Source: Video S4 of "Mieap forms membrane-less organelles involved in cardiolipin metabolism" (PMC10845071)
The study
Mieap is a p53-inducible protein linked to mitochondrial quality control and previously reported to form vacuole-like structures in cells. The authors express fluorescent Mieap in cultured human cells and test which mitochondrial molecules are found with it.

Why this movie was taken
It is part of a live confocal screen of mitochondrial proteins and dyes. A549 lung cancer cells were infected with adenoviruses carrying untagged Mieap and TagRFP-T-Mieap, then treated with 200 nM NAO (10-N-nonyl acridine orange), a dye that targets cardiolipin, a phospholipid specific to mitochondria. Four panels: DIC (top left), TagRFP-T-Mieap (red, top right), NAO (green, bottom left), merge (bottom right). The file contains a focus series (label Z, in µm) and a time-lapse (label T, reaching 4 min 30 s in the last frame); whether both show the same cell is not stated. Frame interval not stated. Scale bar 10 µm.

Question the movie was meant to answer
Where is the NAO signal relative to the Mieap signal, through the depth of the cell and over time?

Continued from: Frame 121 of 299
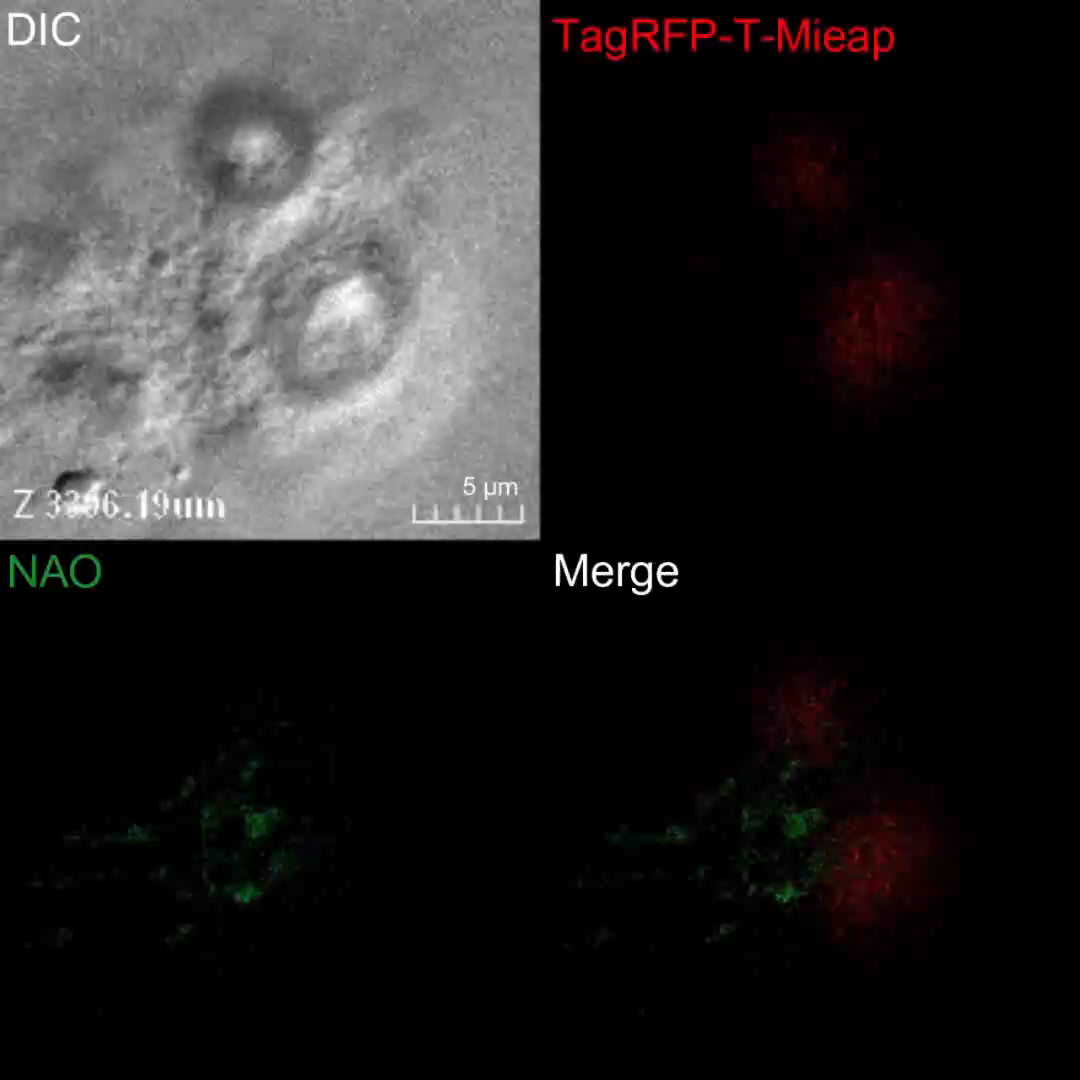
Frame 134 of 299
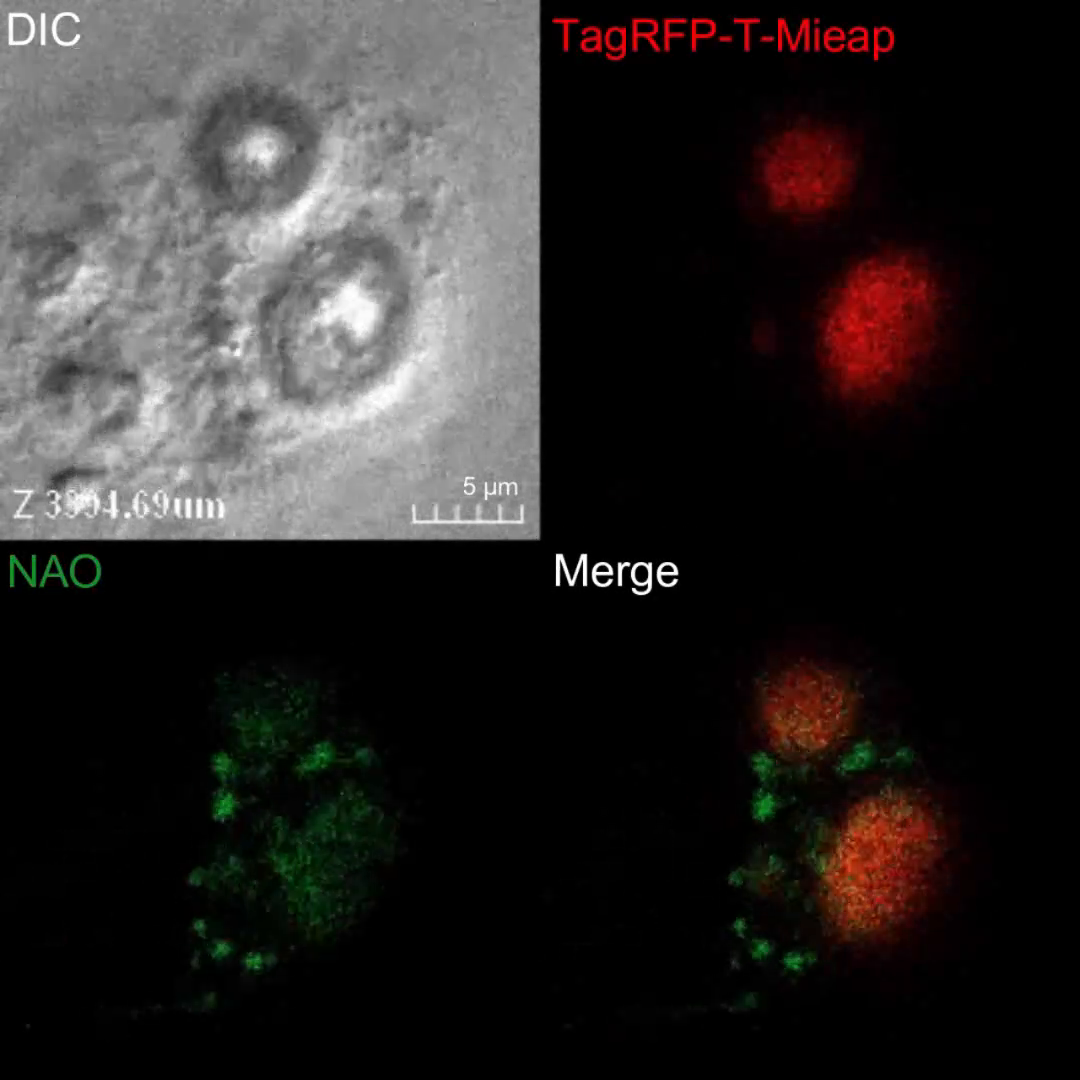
The Mieap bodies carry NAO through their interiors as soon as the section enters them, with no NAO-rich rim or distinct mitochondrion-like fragments. Over 1.5 µm of focus, Mieap brightens into two well-defined profiles and a weaker, grainy NAO signal fills in with it. This favours lipid dispersed through the Mieap-rich phase over engulfed whole mitochondria, though finer membrane pieces would be unresolved and the graininess is partly detector noise. The shared pockets are not yet evident, so dense phase probably caps them.

The neighbouring mitochondria now appear as separate clumps about 1 µm across, brighter than the bodies and without detectable Mieap. My earlier broken ring dissolved within 0.3–0.6 µm of focus, so it was probably a chance arrangement rather than mitochondria wrapping a large vesicle. The fainter fragments farther away fade with depth, consistent with mitochondria lying over the nucleus. A small, faint body among the clumps shows both signals.

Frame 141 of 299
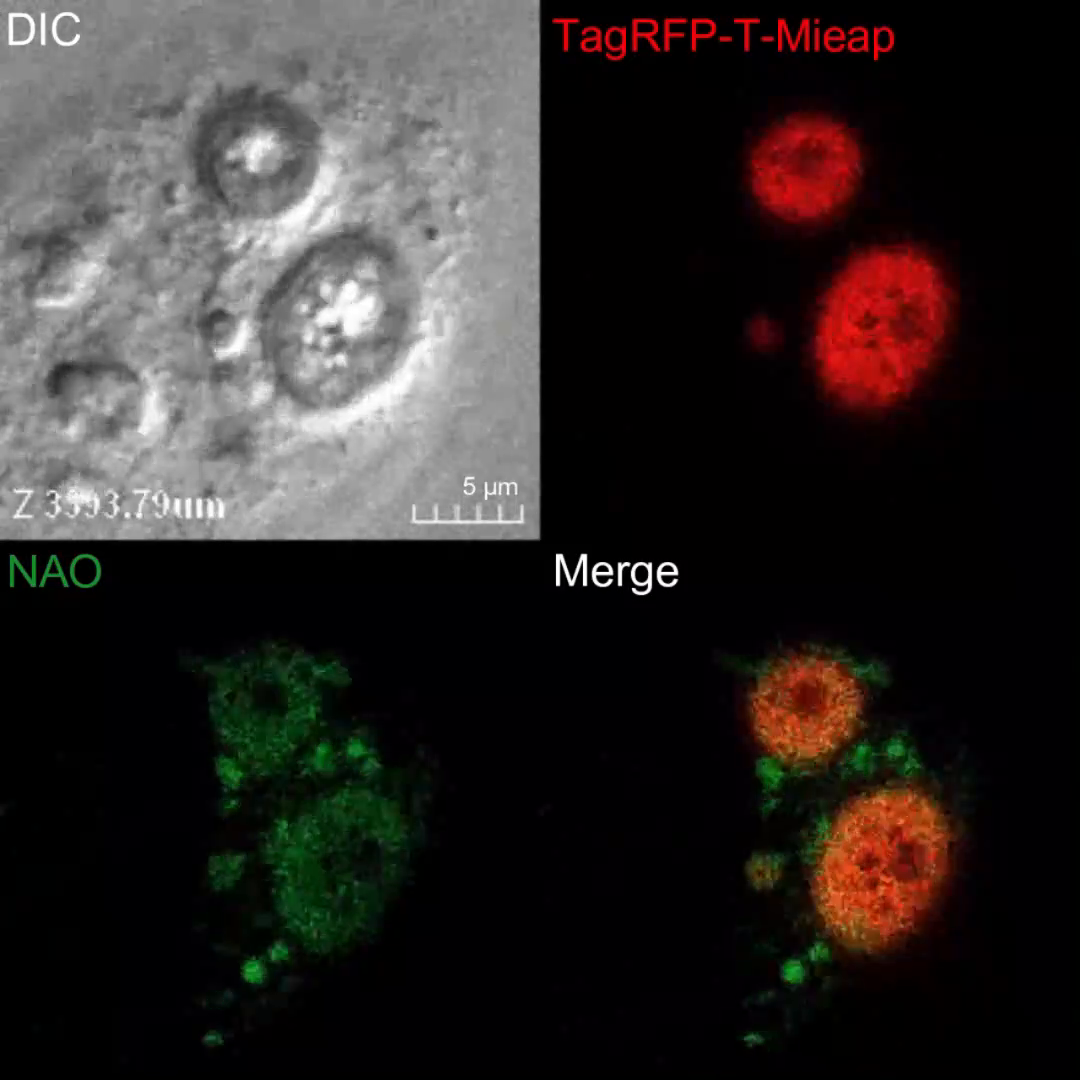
The Mieap bodies enclose pockets that lack both Mieap and NAO, so their dense phase has internal boundaries that both signals respect. Over 0.9 µm of focus, one central pocket opens in the smaller body and several in the larger, near the refractile inclusions in DIC. This supports the earlier guess that dense phase caps them. The pockets could hold dilute fluid or another material that excludes Mieap and takes up little NAO. Around them NAO stays grainy but broadly distributed, still without a distinct bright rim.

The small body beside the larger one is now a distinct sphere, just over 1 µm across. Its Mieap is much dimmer than in the large bodies, yet its NAO is similar, which argues against a fixed bleed-through of TagRFP explaining the NAO signal, though blur from nearby mitochondria could contribute. Lipid content relative to Mieap may therefore differ between bodies. Mitochondrial clumps and faint NAO-labelled strands flank the bodies, still without detectable Mieap.

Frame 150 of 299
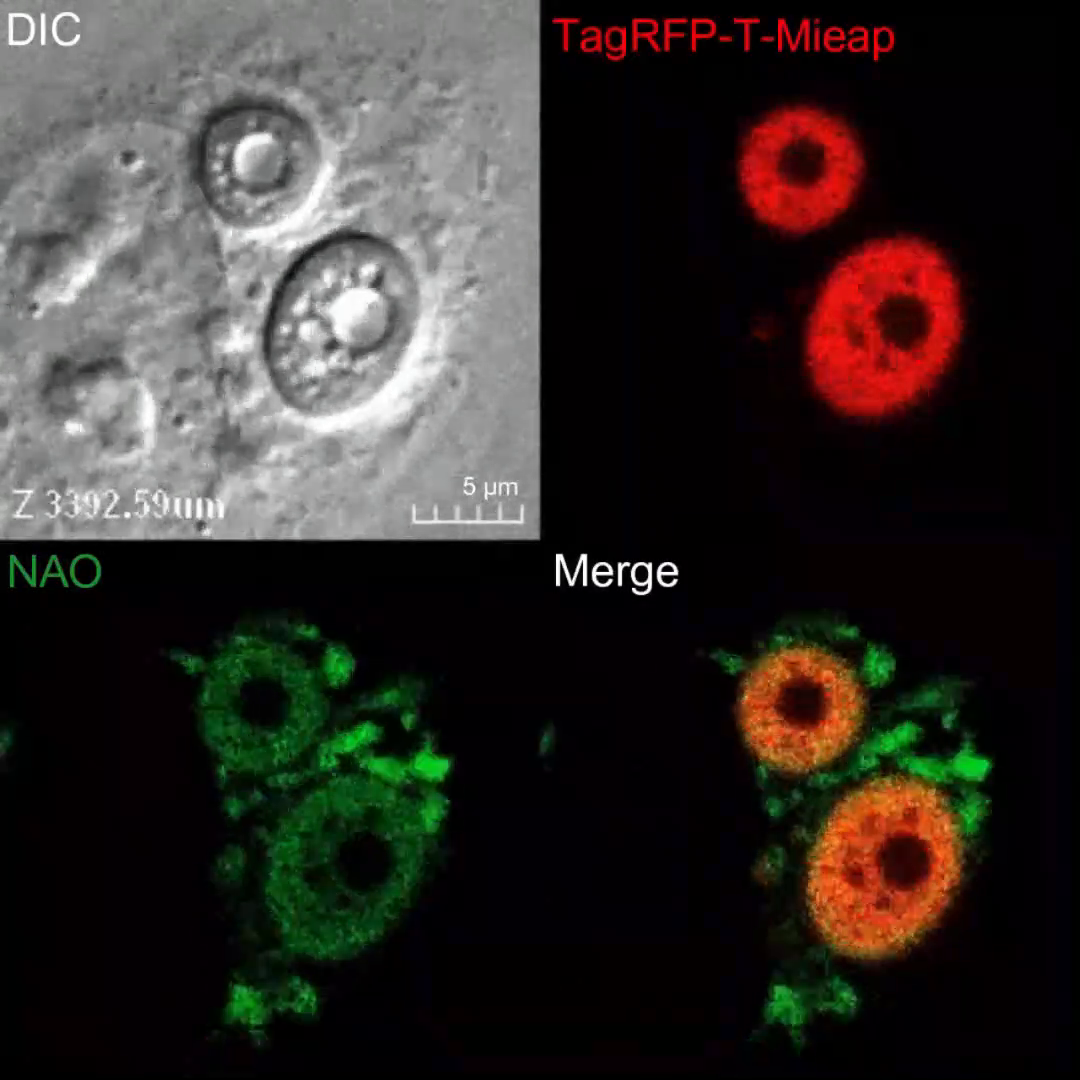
Each Mieap body is organised as a dense phase around a single dominant spherical pocket, just over 2 µm across, with much smaller pockets clustered beside it. Over 1.2 µm of focus, these main pockets become round, sharp and nearly empty of both Mieap and NAO, matching smooth spheres in DIC. The small pockets appear in DIC as beads around the main one in both bodies and leave a rim of dense phase free of visible pockets outside them. Roundness suggests that interfacial tension shapes a fluid or droplet-like content. The spheres' DIC shading appears reversed relative to the bodies, hinting at a dilute, lower-index interior rather than lipid droplets.

NAO is not spread as evenly as Mieap. In the larger body it is strongest in about the outer half micrometre and falls by roughly a quarter within the next micrometre inward, while Mieap stays nearly flat. Small unresolved pockets or slow dye entry could cause this, or the lipid may favour the outer layer. No sharp NAO line marks the pockets, so there is no sign of a cardiolipin-rich membrane lining them. Brighter mitochondrial rods now pack between and around the bodies, still without detectable Mieap. The small double-labelled body fades in both channels as the plane leaves it, so it is shallow and was probably not continuous with the larger one.

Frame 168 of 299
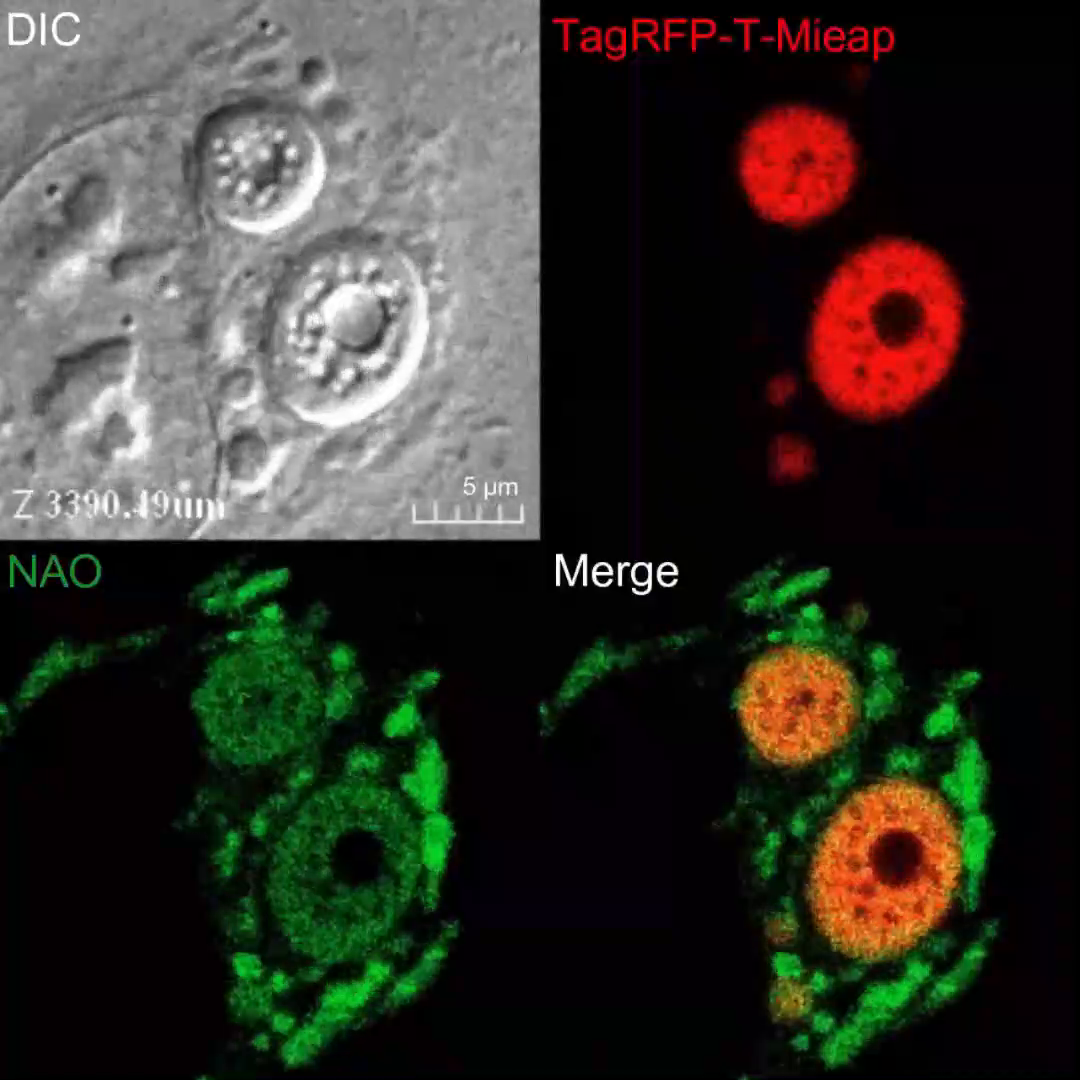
The Mieap bodies are emulsion-like, with many small pockets dispersed through a dense phase that carries both Mieap and NAO. Over this 2.1 µm descent, the smaller body's main pocket shrinks to a trace while the larger body's stays open, so the former is an enclosed cavity rather than a channel through the body. Numerous pockets about 0.5 µm across show as beads in DIC in both bodies, and the larger of them also in Mieap. Large pockets may grow by fusion of small ones, but a focus series cannot show that. NAO is too grainy to resolve most small pockets, yet it still forms no line around the large one.

NAO remains enriched toward the bodies' outer layer: relative to Mieap it falls by about a third from just inside the edge to the core of the larger body, and more weakly in the smaller one. The gradient persists where no mitochondrion touches the surface, so neighbouring light does not explain it.

Two other small bodies come into focus near the nuclear edge, with dimmer Mieap but NAO at least nearly as strong as in the large bodies, strengthening the case against simple TagRFP bleed-through. Longer mitochondria flank the larger body and follow the nuclear border, without detectable Mieap.

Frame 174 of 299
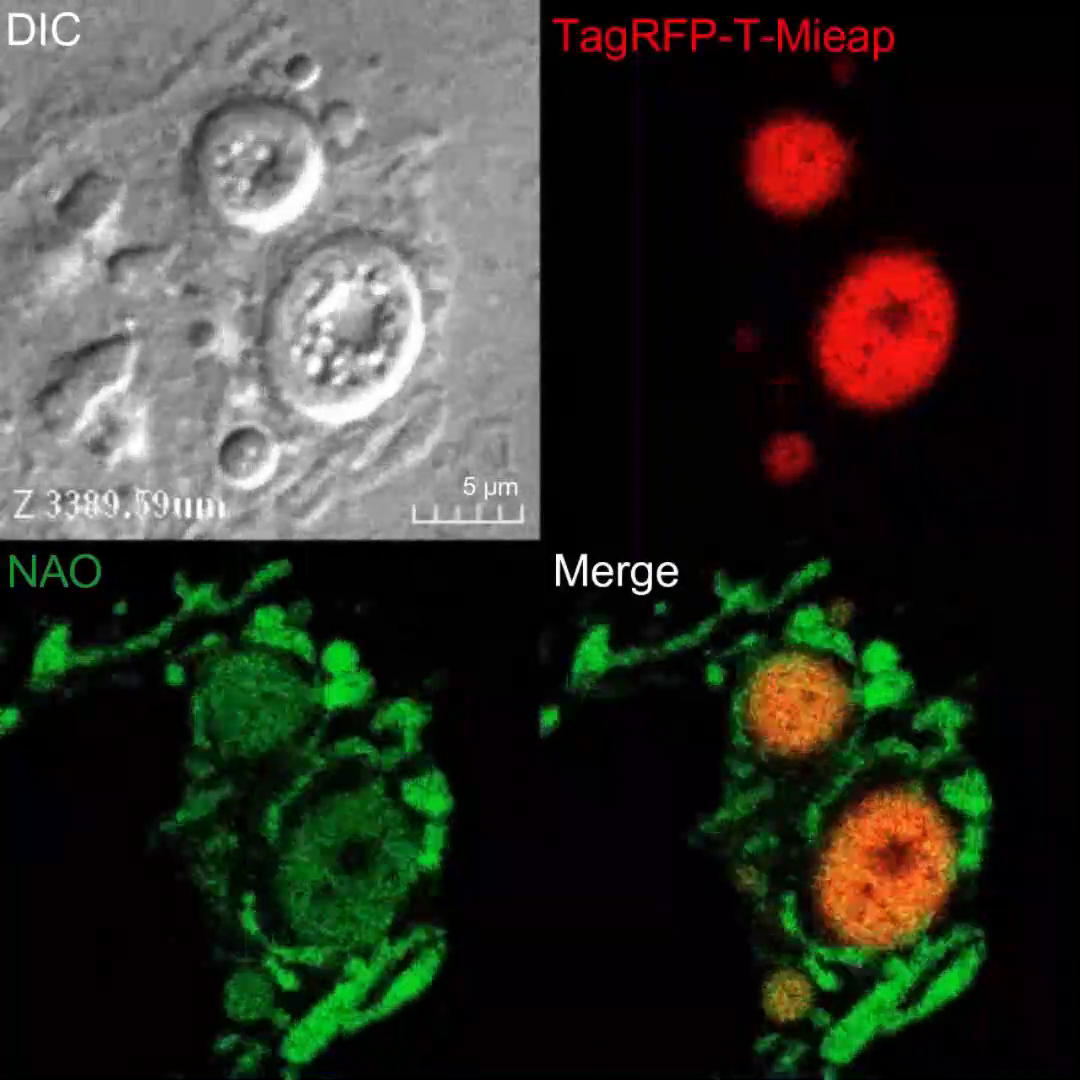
The larger Mieap body's main pocket is also an enclosed cavity, because dense phase carrying both Mieap and NAO closes beneath it. Over 0.9 µm of descent its dark, sharp profile shrinks to a blurred remnant, as the smaller body's pocket did before. Most small pockets also fade from the Mieap signal and both bodies narrow, consistent with a lower shell containing few pockets large enough to resolve.

Mitochondria follow the larger body's surface: thin, curved NAO-labelled threads sharpen along its side facing the nucleus and beside its lower edge, separated from the Mieap profile by a dark gap. They show no detectable Mieap and do not form a continuous shell in this plane. Whether they only skirt the body or bend beneath it depends on deeper sections. Elongated profiles in DIC match the thick rods beside it, supporting their identity as mitochondria.

One small body near the nuclear edge becomes a sharp sphere, about 2 µm across, filled with both signals. The nuclear outline fades in DIC, while a branched mitochondrial thread sharpens along its border.

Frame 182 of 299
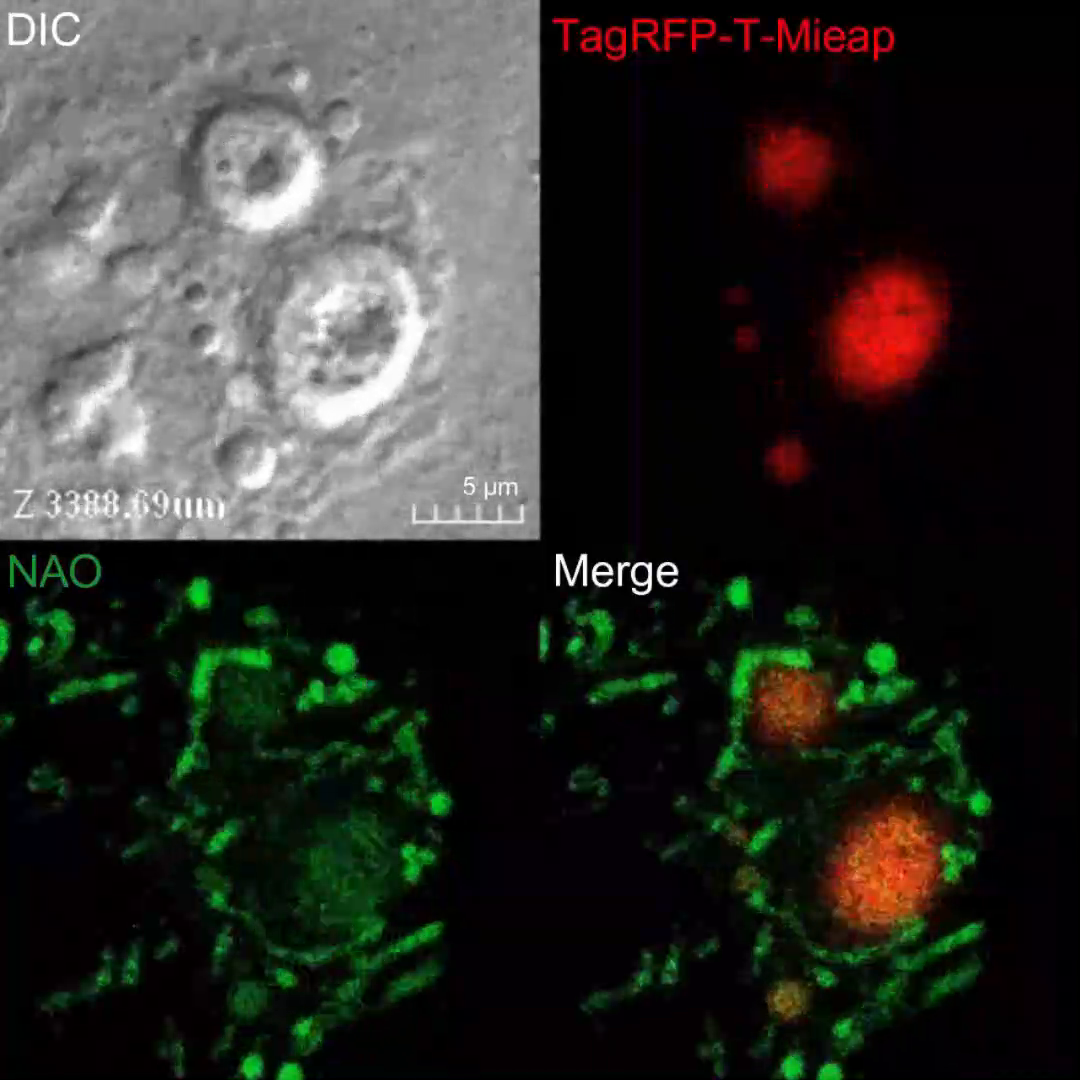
The Mieap bodies taper as the section descends 0.9 µm into their lower halves, and mitochondria occupy part of the space this leaves. A bent NAO-labelled mitochondrion now sharpens against the smaller body, over the edge of its wider profile above, so it probably curves beneath the body's flank. It shows no detectable Mieap, and the Mieap-rich phase does not visibly merge with it.

Around the larger body, the mitochondrial arc stays near the body's former outline while the Mieap profile retreats and the gap widens, so those threads mostly skirt the body rather than tuck beneath it.

The larger body's main pocket has closed to faint traces. Inside both bodies NAO fades more than Mieap, probably because the weaker signal reaches its detection limit first. Two tiny bodies near the nuclear border show faint Mieap, at least one with NAO, while mitochondria begin to appear beneath the nucleus.

